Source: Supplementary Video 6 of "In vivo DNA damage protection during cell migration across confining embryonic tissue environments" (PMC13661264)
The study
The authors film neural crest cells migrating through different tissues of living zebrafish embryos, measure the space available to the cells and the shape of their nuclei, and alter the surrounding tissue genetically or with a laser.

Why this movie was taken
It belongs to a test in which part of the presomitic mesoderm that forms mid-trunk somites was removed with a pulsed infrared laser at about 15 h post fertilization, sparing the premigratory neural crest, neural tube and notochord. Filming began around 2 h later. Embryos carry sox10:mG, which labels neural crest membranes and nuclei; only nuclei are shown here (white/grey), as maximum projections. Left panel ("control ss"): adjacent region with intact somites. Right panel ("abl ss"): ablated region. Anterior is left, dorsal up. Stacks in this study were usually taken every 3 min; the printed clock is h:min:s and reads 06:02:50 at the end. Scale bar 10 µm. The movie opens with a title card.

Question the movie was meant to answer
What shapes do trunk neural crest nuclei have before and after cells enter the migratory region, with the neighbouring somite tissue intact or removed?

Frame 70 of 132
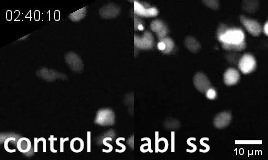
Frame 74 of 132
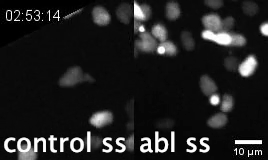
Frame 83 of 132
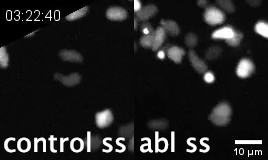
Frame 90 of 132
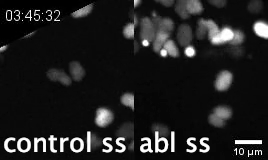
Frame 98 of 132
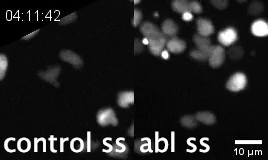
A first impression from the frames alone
A thin nuclear process goes first and the bulk follows, in several nuclei and directions. Seen: a round nucleus extends a slender posterior process about 8 µm long, its bulk then appears at that end and a thin tail is left behind (frames 66-74). The same order recurs anteriorly (about frames 100-103), posteriorly in a bright nucleus (113-117) and in a strap about 20 µm long (117-124). Inference: the nucleus probes or is drawn into a gap narrower than itself, and material flows through before the shape recovers. A rear squeeze, a front pull and local chromatin softening would all fit. Beside the ablation a similar sequence is brief and rare.

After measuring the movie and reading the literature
Neural crest nuclei sometimes send an arm first
In zebrafish trunk neural crest, a nucleus can push out a narrow arm and then move its bulk into it, but this followed only 22 of 47 scored arms beside intact somites (17 times the nucleus stayed, 8 times it moved away).

The tests that the strong claim needs either failed or could not be run. In this movie alone, arm direction does not predict bulk movement: 6 of 11 episodes toward, 2 staying, 3 away. Gap width, 3D volume and force were not measurable, and no calls remain to cluster episodes by nucleus or to check them by hand.

What is seen is narrower. Trunk neural crest nuclei pass between somite and neural tube through spaces smaller than themselves. From frame 66 to 69 a dim nucleus grows a posterior arm of 7-8 µm. The arm shortens at 70, and at 71 the bulk lies posterior with a tail of about 9 µm. Area stays at 248-276 pixels, so this is one nucleus changing shape. It then overlaps a neighbour, so the ending at 72-74 is unsafe. Similar sequences appear at 100-103 and in two bright nuclei at 113-117, going opposite ways. Two failures were omitted: a lobe at 60-64 and an arm at 67-72, both withdrawn.

The named events at 66-74, 100-103 and 113-117 are not in the automated counts. Those counts, pooled over four intact-tissue movies, give 22 of 47 arms followed by the bulk, 17 with no shift and 8 with movement away (sign p 0.016, shuffle p 0.02). More than half of the arms do not lead, over half of the episodes come from Video 14, and independence was assumed. An earlier event detector gave 3 of 3 control events in the opposite direction, and frame-level prediction was null. The arm-then-tail sequence occurs in 11 of 47, and a tail rule fails, 16 to 14.

Arms are commoner beside intact somites than beside the ablation, 41% against 9% of nucleus-frames, in one embryo with unequal crops; other intact movies give 24-26%. This fits the paper's circularity result. Direction is different: beside the ablation 3 of 8 moved toward and none away, so dependence of the bias on somites is not shown.

A narrow lobe that fills or is withdrawn remains the simplest description, about 60% likely. Pull, push and softening are untested; front-depleted Lap2β is only compatible. The nearest opened paper, PMC11338266, already shows successful and failed nuclear passage in soft channels. What is left is an in vivo tally in neural crest. I found no arm direction or retraction in the source text read, but its figures were not viewable and Supplementary Figs 1-2 were not opened.

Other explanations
Non-directed squeezing, with bulk following an arm by chance or because a moving nucleus elongates forward: about 30%. For: main movie not significant, 17 of 47 stayed, bias also beside ablation, frame-level nulls. Direction is read in the first elongated frame, so a nucleus already moving can score 'toward'. Against: pooled 22 to 8 and clear single sequences.
Overlapping nuclei in maximum projection: about 5% for the whole finding, certain for frames 72-74. Against at 66-71: constant area and continuous neck.
Tracking or segmentation bias: about 5%. Broken tracks removed the most visible events; thresholds (1.3, 1.0, 2 µm) were not varied except for requiring >=2 frames (19/9/6 of 34).
Rear squeeze, front pull, local softening: not separable. Front-depleted Lap2β is compatible with softening or weaker tethering, not a test.

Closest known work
Nearest opened: PMC11338266 (read in part): cancer cells in soft channels, repeated nuclear passage with large deformation, reversals, frequent unsuccessful nuclear translocations in the narrowest channels, and a pull-versus-push analysis. Same: confined nucleus, successes and failures. Differs: in vitro, single straight channel; in the part read it is the cell protrusion that tries the channel.
PMC9208757 (passages): zebrafish retinal horizontal cells, reversible nuclear deformation and direction changes at obstacles in vivo. Differs: no arm-first order in the passages read.
PMC13661264 (source, opened): same cells and movies; deformation and recovery, front Lap2β loss.
Abstracts only: PMC10617605, PMC4796365, PMC12867410. Renkawitz 2019 (nuclear positioning) seen only as a citation, not read.
Left as new: an in vivo tally of arms that lead and arms that fail in neural crest nuclei, 22/17/8 of 47.

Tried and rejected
Round-to-round events: tracks broke at overlaps, and all 3 detected control events scored opposite to the claim at onset (cosines -0.92, -0.43, -0.69). Beside ablation the same detector gave 3 of 6 positive. First pass on Videos 3, 7 and 14 tracked burnt-in text; removed in a check. Frame-level prediction: null. General trailing-tail rule: rejected (14 along, 16 opposite). LaminB2 knockdown: 7/7/3 of 17, not distinguishable. Not run, no calls left: clustering by nucleus, hand check of the 47 episodes, matched crops, 3D separation, gap width per arm.

